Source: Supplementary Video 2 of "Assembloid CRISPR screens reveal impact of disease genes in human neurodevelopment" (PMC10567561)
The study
The authors grow human stem cells into organoids resembling the ventral forebrain (hSO, where cortical interneurons arise) and the cortex (hCO), fuse the two into forebrain assembloids (hFA), and use CRISPR to test what neurodevelopmental disorder genes do in interneuron generation and migration.

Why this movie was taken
To compare single migrating cells with and without LNPK, which encodes a protein proposed to stabilise three-way junctions of endoplasmic reticulum tubules. Top panel: control (Cas9-CTL, Cas9 protein without guide RNAs). Bottom panel: LNPK KO (from a knockout cell pool). The Dlxi1/2b::eGFP reporter (shown in white) labels cells of the interneuron lineage from the hSO; the hCO is unlabelled. Per the text, such cells were filmed live on the hCO side by confocal microscopy, 10x objective, about 20 min per frame. The printed clock, read as hours:minutes, runs from 00:00 to 02:52. Scale bars 30 µm. The numbers and yellow triangles were added by the authors; the caption does not explain them.

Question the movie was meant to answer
How do control and LNPK KO interneurons move over time, and does their movement differ?

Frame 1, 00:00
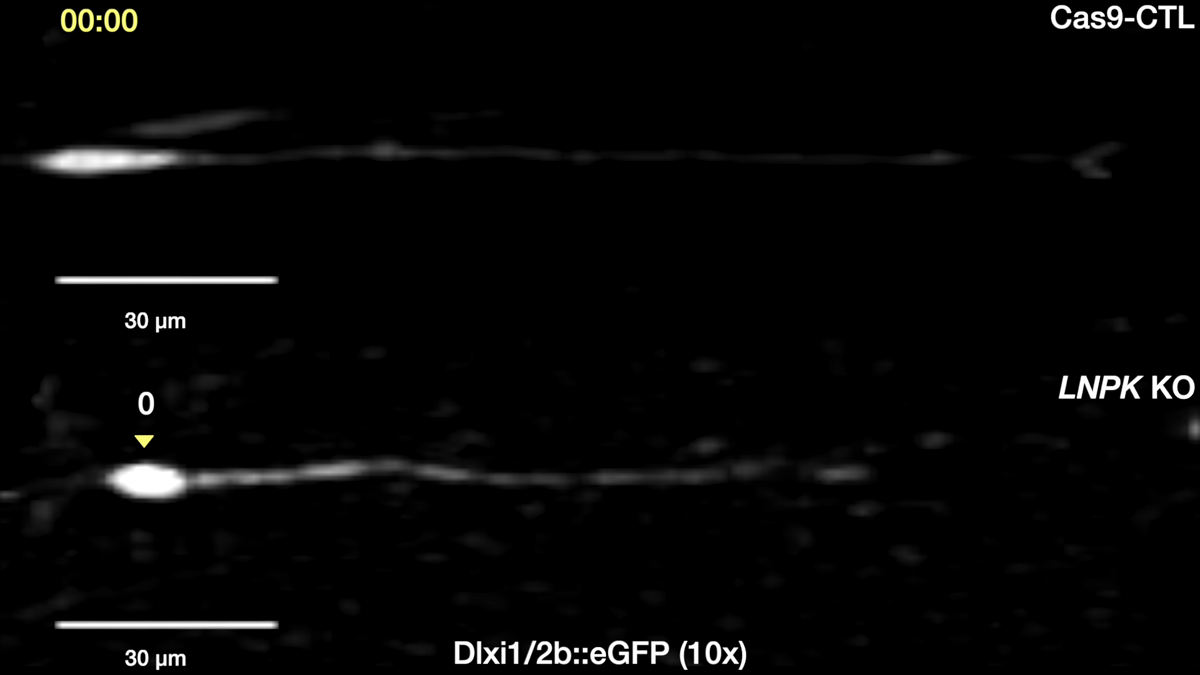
Each panel follows one interneuron-lineage cell, reported by Dlxi1/2b::eGFP, that was born in the ventral-forebrain organoid and has crossed into the unlabelled cortical one. In other work, such neurons migrate by saltation. A leading process explores and selects the path, a cytoplasmic swelling carrying the centrosome and Golgi moves ahead of the nucleus, and then microtubule pulling and actomyosin contraction at the rear drive the nucleus forward in a jump (nucleokinesis; PMC7642122). The ER extends through this cytoplasm, so losing LNPK, proposed to stabilise its tubule junctions, might disturb the cycle. The experiment asks whether nuclear jumps change when LNPK is targeted.

Both cells are already polarised, each extending one dominant process in the same direction. The control soma is drawn out to roughly 20 µm and tapers into a thin process that can be followed, with faint gaps, for about 125-130 µm to a forked tip, consistent with a branching growth cone sampling directions. The LNPK KO soma is compact, about 10 µm long, with a process of at least 90 µm. Loss of LNPK therefore has not prevented this cell from polarising, if it is truly edited, since it comes from a knockout pool. The soma shapes may only reflect different phases of the cycle. The "0" over the KO soma probably marks its starting position; movement cannot yet be judged.

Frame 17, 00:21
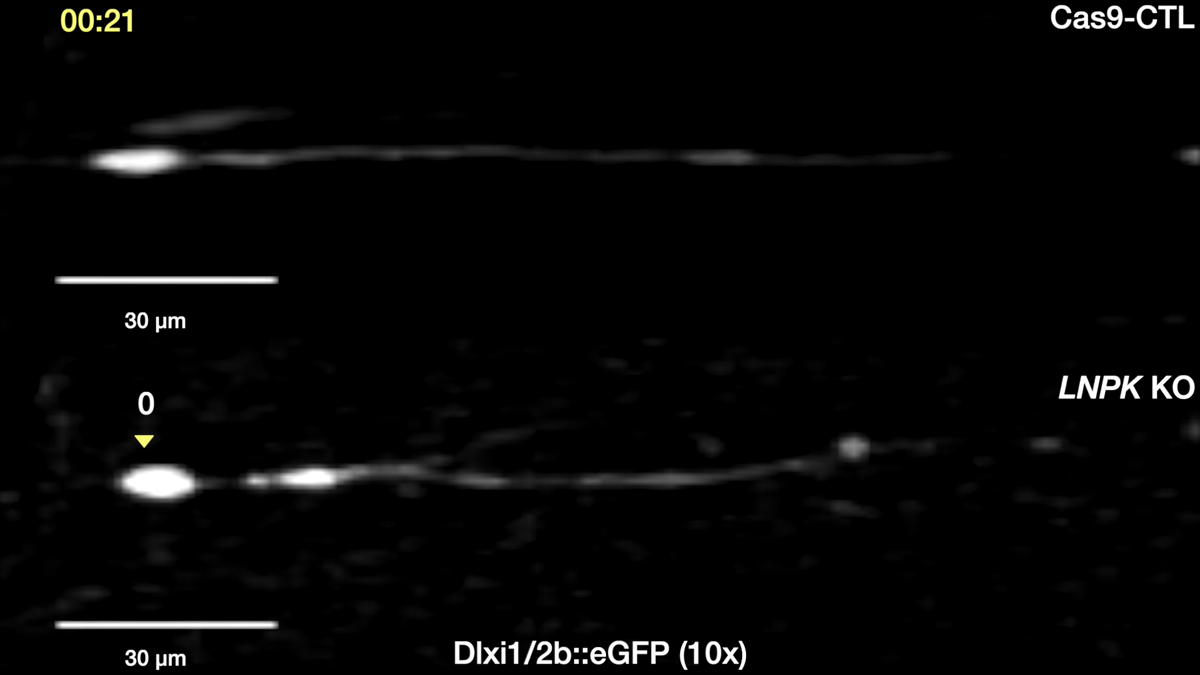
Both cells are now sending cytoplasm ahead of the soma, while the control cell also pulls up its rear. The back of the control soma has advanced about 7-8 µm while the front has barely moved, so the soma has shortened from about 18 to 12 µm. Actomyosin contraction behind the nucleus probably drives this, though eGFP shows neither the motor nor the nucleus. A faint swelling has appeared in its leading process about 13-15 µm ahead. The forked tip is no longer visible, and an isolated bright spot lies about 10 µm beyond its earlier place. Because no visible process joins that spot to the cell, it does not show that the growth cone has extended.

The LNPK KO soma has crept only 1-2 µm from its "0". Cytoplasm has gathered into a bright swelling about 20 µm ahead, joined to the soma by a thin neck. This is probably the swelling that precedes nucleokinesis, so this cell can still prepare a jump. A thin side branch can now be seen diverging from its leading process beyond the swelling, so the cell has two possible paths. Whether the nucleus follows is the next test. The control's rounding supports phase, rather than genotype, as the reason for the initial difference in soma shape.

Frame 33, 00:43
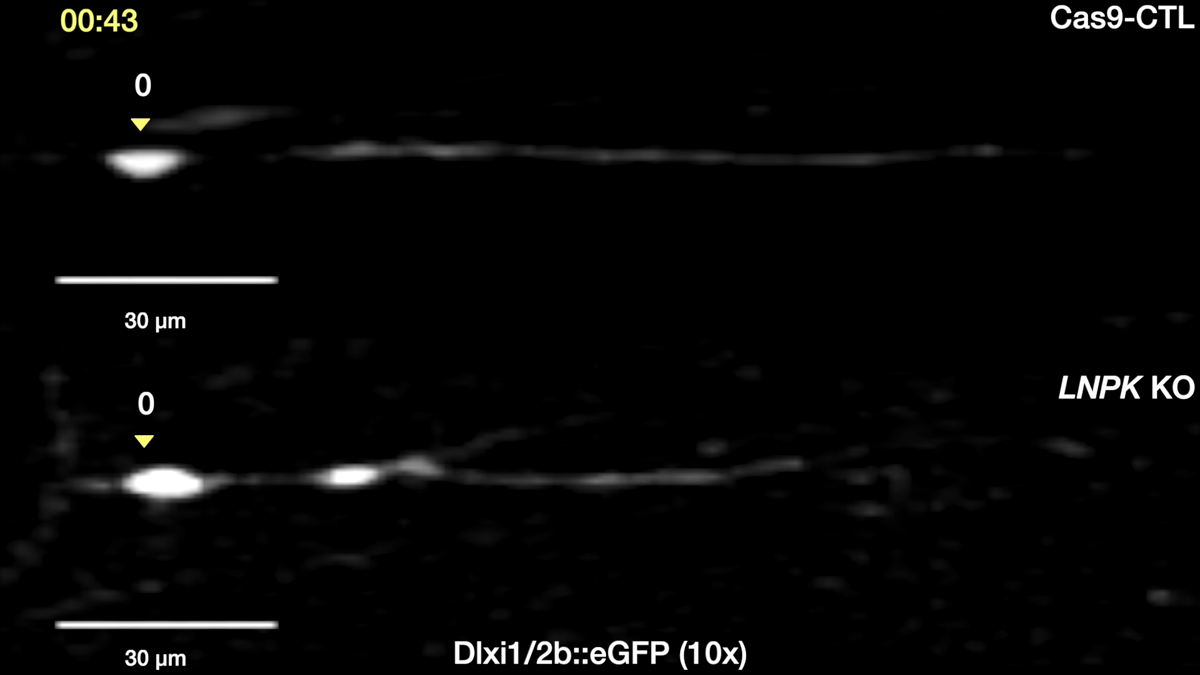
Both cells now hold their somas back while cytoplasm moves ahead in the leading process. The control soma has nearly finished its rear retraction: its back has come up about another 2 µm against a still front, leaving it about 9 µm long. The swelling that lay just ahead of it is now probably the one some 16-18 µm further on, about 30 µm ahead of the soma, with a second bright stretch about 12 µm beyond. The intervening process is too thin or dim to see, so this cell may be loading its next jump. Its process can be traced only dimly toward its far end, and no growth cone is resolved there.

In the LNPK KO cell, the swelling has advanced about 5-6 µm to roughly 26 µm ahead of a soma that crept only 1 µm, and a dimmer swelling now sits at the base of the side branch, which is still extended. Forward cytoplasmic transport therefore continues, but nuclear following has not begun. Such a lag is also normal before a jump, so it does not yet show a defect. The control now receives its own "0" at this parked position, while the KO's "0" stays put as its soma creeps, which fits labels for resting positions.

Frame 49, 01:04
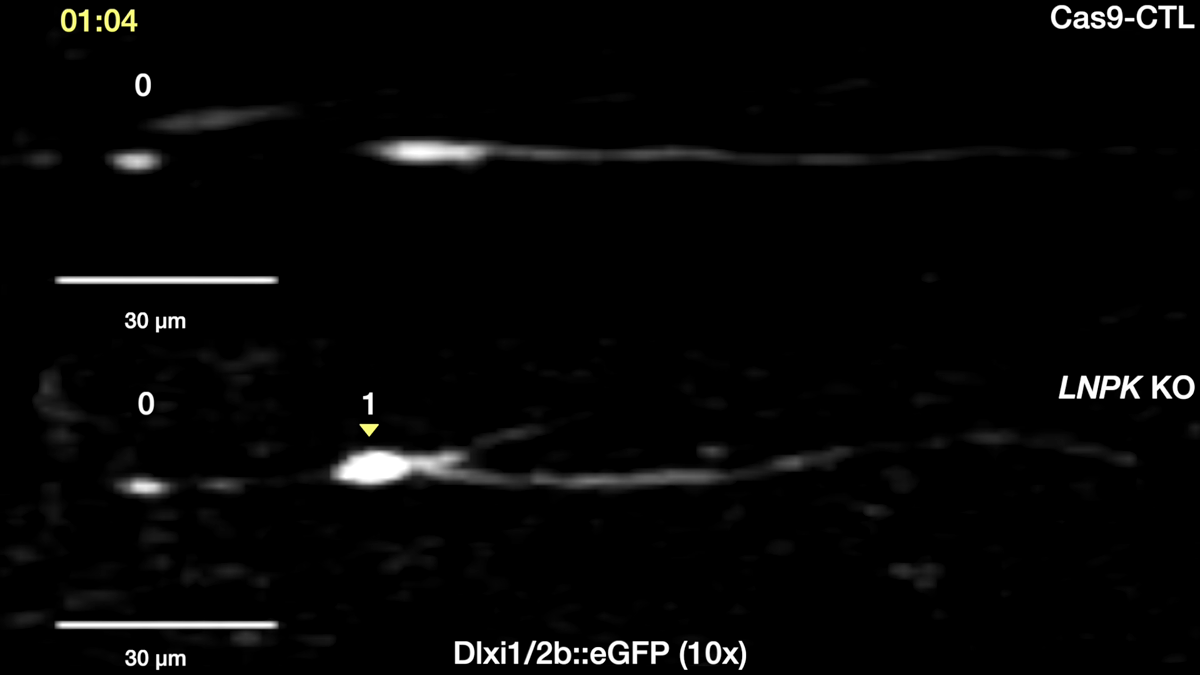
Both cells have made a nuclear jump within one 21-minute interval, landing where cytoplasm had gathered beforehand. The LNPK KO soma moved about 29 µm, to just past its swelling and beside the fork in its leading process; both branches are still present. The control's bright body is now about 38-40 µm ahead, between its two earlier bright stretches, supporting the idea that both were loading a jump. In the interval before, both somas had crept only about 1 µm, so this is saltation: a pause, then release, probably by microtubule pulling and rear actomyosin contraction.

Each cell leaves a smaller, dimmer spot at its old position, probably cytoplasm in the trailing process awaiting retraction. The control body is drawn out to about 14 µm and not yet marked "1"; without a nuclear marker, its transfer may be unfinished. The KO's "1" beside a retained "0" indicates that the labels number successive resting positions. This KO-pool cell can therefore jump; frequency remains the open comparison.

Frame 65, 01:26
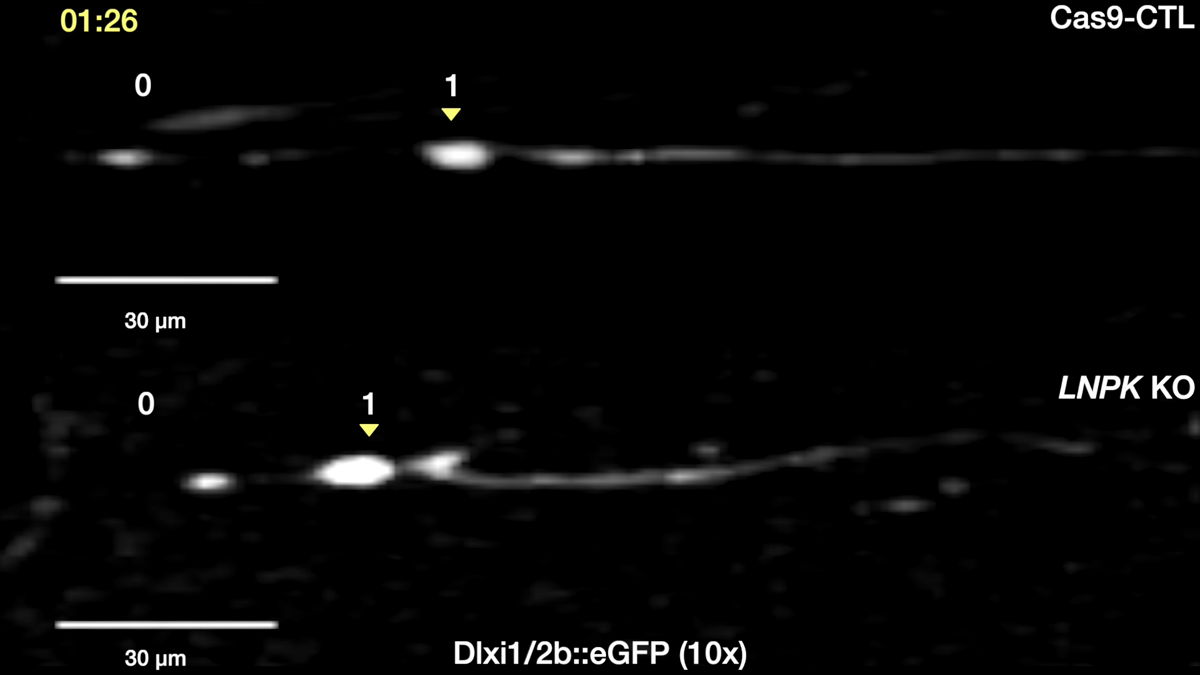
Both cells have settled after their jumps, and cytoplasm is already gathering ahead of each soma. The control cell has pulled up its rear by about 6-7 µm while its front held nearly still, shortening from about 14 to 8 µm, the same sequence it showed at 00:21 and again probably driven by rear actomyosin contraction. It now carries its "1", so this pull-up appears to complete the jump. A new swelling lies about 16 µm ahead in the leading process, probably the start of another cycle.

The LNPK KO soma has slipped back about 2 µm, while a thin neck now separates it from a swelling at the fork, about 11 µm ahead. The side branch has shortened to a stub, which may mean the cell is committing to the main branch. Its trailing spot lies about 9 µm further forward, consistent with rear retraction, although the dimmer neighbouring spot may simply have filled. This cell therefore still appears able to reload; whether it jumps again is the useful comparison.

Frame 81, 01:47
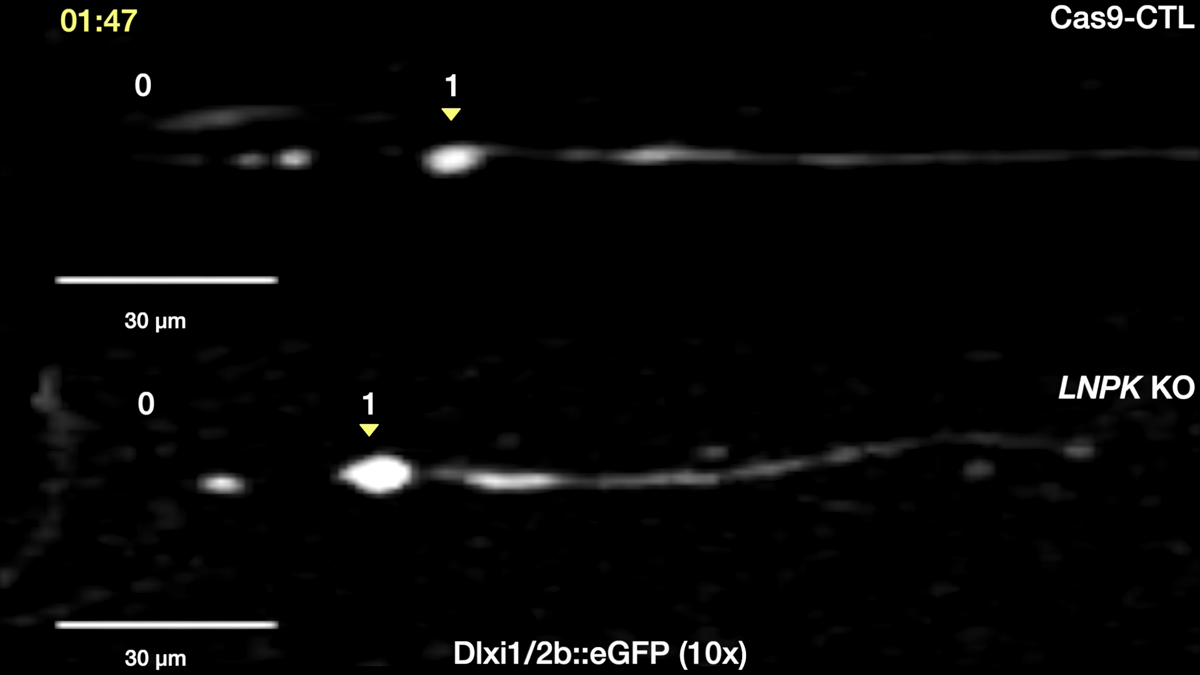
Both cells are loading a second jump: the somas stay nearly parked while cytoplasm is carried forward in the leading process. In the control cell, the swelling has advanced about 11 µm to lie roughly 28 µm ahead of a soma that has shifted less than 1 µm. In the LNPK KO cell, the swelling has moved about 10 µm to some 18 µm ahead, while the soma has crept about 3 µm. Forward transport over this interval is therefore similar in this pair, but 43 minutes after both landings were first seen the KO cell's swelling lies about 10 µm nearer its soma.

The KO cell's side-branch stub is gone and its cytoplasm now lies in the main branch, strengthening the idea that it has committed to that path.

The control's rearmost bright spot has gone, and two spots now lie 17-24 µm further forward, probably from trailing-process retraction, although one may be the earlier dim spot brightened. The KO trailing spot moved only about 2 µm. Neither nucleus has visibly followed yet.

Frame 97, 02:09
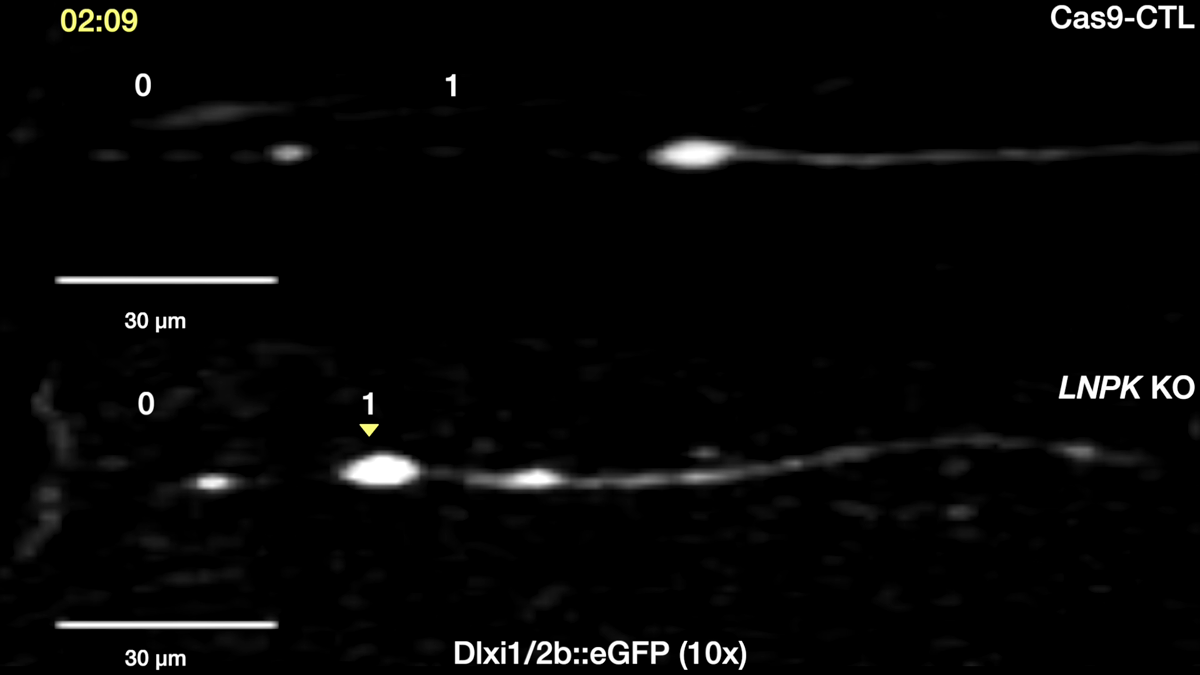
The two cells now diverge: the control cell has made its second nuclear jump, while the LNPK KO cell is still waiting. The control soma has moved about 34 µm, to about 6 µm beyond where its swelling lay, and no separate swelling remains ahead of it. The soma has probably merged with that cytoplasm, again in a single interval after a near-stationary pause. It is drawn out from about 7 to 10 µm and not yet marked "2", so rear contraction may be unfinished. One trailing spot stays behind and only faint fragments mark the path.

The KO soma has hardly moved. Its swelling has become more compact, with its brightest part now about 21 µm ahead, so cytoplasm has gathered but the nucleus has not followed. Nuclear translocation is what visibly lags, but preparation may lag too: this swelling has not reached the roughly 26-30 µm at which swellings stood in the last frame before the three earlier jumps of this pair. The KO cell may simply be later in its cycle; one missed interval does not establish a defect.

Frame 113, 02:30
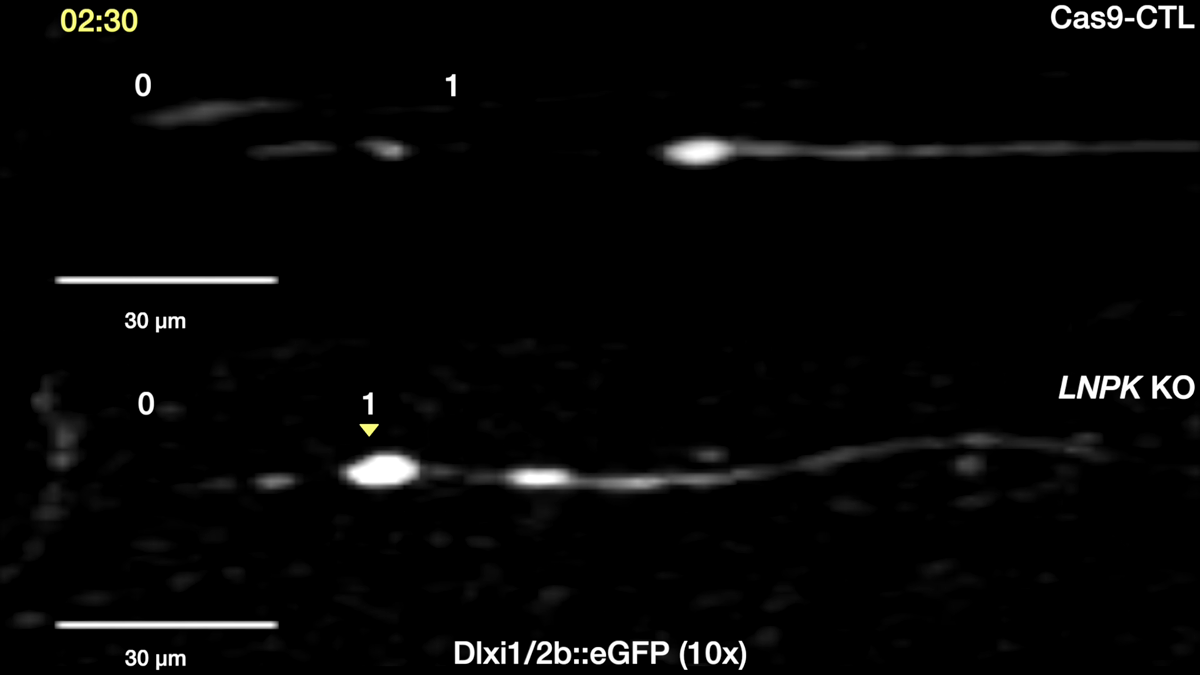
The control cell has settled after its second jump, while the LNPK KO cell remains loaded but unreleased. The control soma's rear has come up only about 1 µm against a still front, so any pull-up is much weaker than after its first jump. No distinct new swelling has formed, but its leading process is brighter over the 25 µm ahead of the soma, probably cytoplasm beginning to move forward again.

In the KO cell, both soma and swelling have moved less than 1 µm and remain about 22 µm apart. The stretch between them has dimmed while the process just beyond the swelling has brightened, so some cytoplasm is probably still moving forward even though the swelling itself holds its place. Its trailing spot lies about 8-9 µm further forward and is dimmer, suggesting that tail retraction continues without nuclear movement; the control's spot is likewise about 14 µm forward. The KO cell has now rested 86 minutes since its landing was first seen, against about 65 between control landings. That fits delayed nucleokinesis, but single cells vary.

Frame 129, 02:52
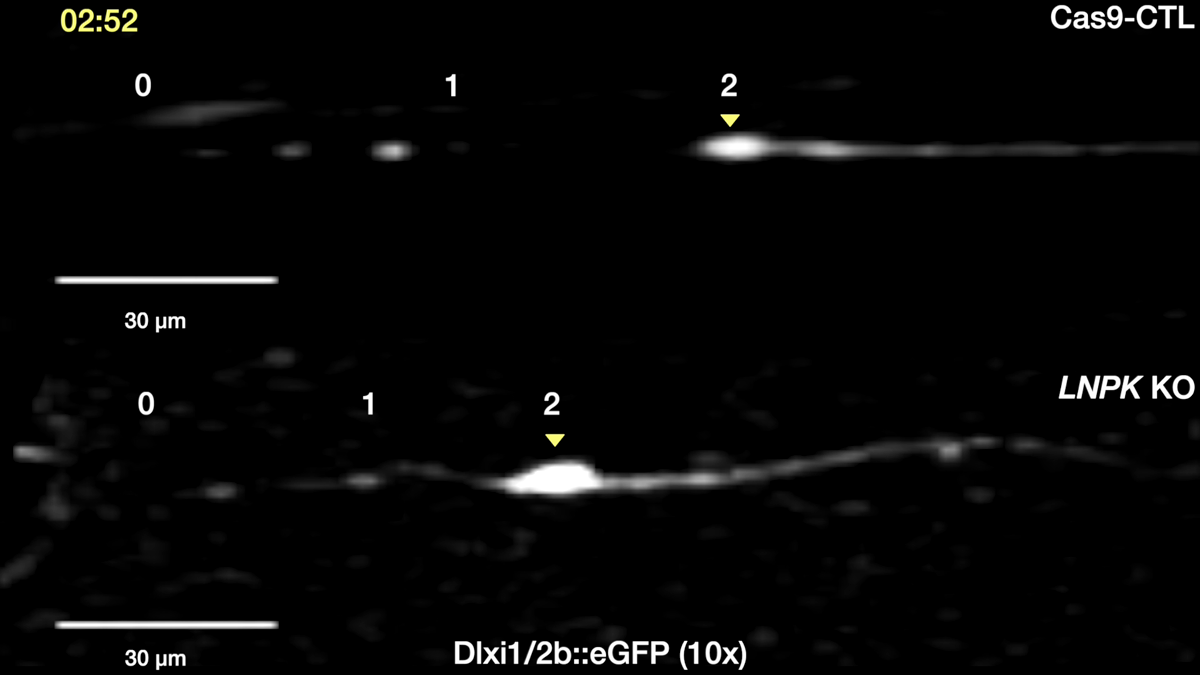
The LNPK KO cell has released its second nuclear jump, so the earlier hold was a delay rather than a block. Its soma moved about 24 µm in one interval, landing about 2 µm beyond where its swelling had waited and absorbing it. The soma is drawn out from about 10 to 13 µm, with a tapered rear. A thin strand runs back from it toward a dim spot near its old resting place, so a trailing process still appears to link the cell to cytoplasm it has yet to bring forward.

The control soma crept about 5 µm, front and rear together, and now carries its "2". A new swelling lies about 13 µm ahead, probably starting a third cycle.

Each cell made two jumps, but the marked positions span about 83 µm in the control and 58 µm in the KO. The KO cell's jumps were shorter, and its landings were 108 rather than 65 minutes apart. Because jumps end near the swelling, limited forward placement of cytoplasm, perhaps including ER, could shorten them. That is a guess: ER is unlabelled here, and this is one cell per condition.

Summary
Two ventral-forebrain-derived interneurons, reported by Dlxi1/2b::eGFP, migrate through cortical tissue by saltation. In each, a leading process extends ahead, cytoplasm gathers in a swelling within it, and the soma then jumps to about that place. Microtubule pulling and rear actomyosin contraction, known from other work (PMC7642122) but unlabelled here, probably drive the jump.

At 00:00 both cells were already polarised. By 00:43 both had loaded cytoplasm ahead of nearly parked somas, and both jumped between 00:43 and 01:04. The control cell rounded up by 01:26, while new swellings formed ahead of both somas and advanced by 01:47. The control cell made its second jump by 02:09. The LNPK KO cell stayed loaded but parked until after 02:30 and made its second jump by 02:52, when the control appeared to be starting a third cycle. The KO cell's side branch, visible from 00:21, shortened after the first jump and was gone by 01:47, leaving one path. Bright spots trailed both cells, and some shifted forward, probably as rear processes retracted.

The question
The movie answers this partly. Both cells move by pauses and jumps, and each makes two, so this KO-pool cell keeps the basic cycle. Its movement is nevertheless slower and its steps are shorter. The authors' marks at 02:52 show steps of about 44 and 39 µm in the control, against 32 and 26 µm in the KO. Landings were first seen 65 minutes apart in the control and 108 in the KO; at one image per 21 minutes, the true intervals could be 43-86 and 86-129 minutes. The divergence begins at 02:09. The authors' companion ER-labelled movie, with different cells, points the same way: four marked steps of about 13-49 µm in the control, against three of about 26-28 µm in the KO. With one cell per condition in each movie, no confirmation that the KO cell is edited, and no ER or nuclear label here, the movie illustrates a difference but cannot establish its cause.

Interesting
First, somas landed near or just beyond their swellings. In the last frame before each jump the swelling stood about 30 and 28 µm ahead in the control, and 26 and 22 µm in the KO; the somas then moved about 40, 34, 29 and 24 µm, the same order. Swelling position may therefore set jump length. In mouse interneurons, JNK inhibition likewise shortened both swelling distance and jumps and lengthened pauses (PMC7642122). Confidence is moderate for the association, since there are only four jumps and the first control jump had two bright stretches, and low for cause. In the companion movies the authors mark ER moving into the leading process before control jumps and place no such mark on the KO cell. Labelling centrosome, ER and nucleus in many cells, then locally disrupting swelling microtubules, would test it.

Second, between 02:09 and 02:30 the KO cell's soma and swelling both held their places before release, although the process beyond the swelling brightened. Loading and nuclear release may be separately controlled, with release delayed. Confidence is low, as pauses vary. Faster imaging with myosin and calcium reporters, plus LNPK rescue in verified knockouts, would test this.

Third, the control cell's trailing spots, still visible at 02:52, lie tens of micrometres behind the soma with no clear link to it, whereas a thin strand runs back from the KO soma toward its nearest spot. The spots could be swellings in a thin retracting process or cytoplasm shed by the cell; the strand favours the first for the KO cell. Confidence is low. A membrane label would show any connection, and photobleaching would test continuity.

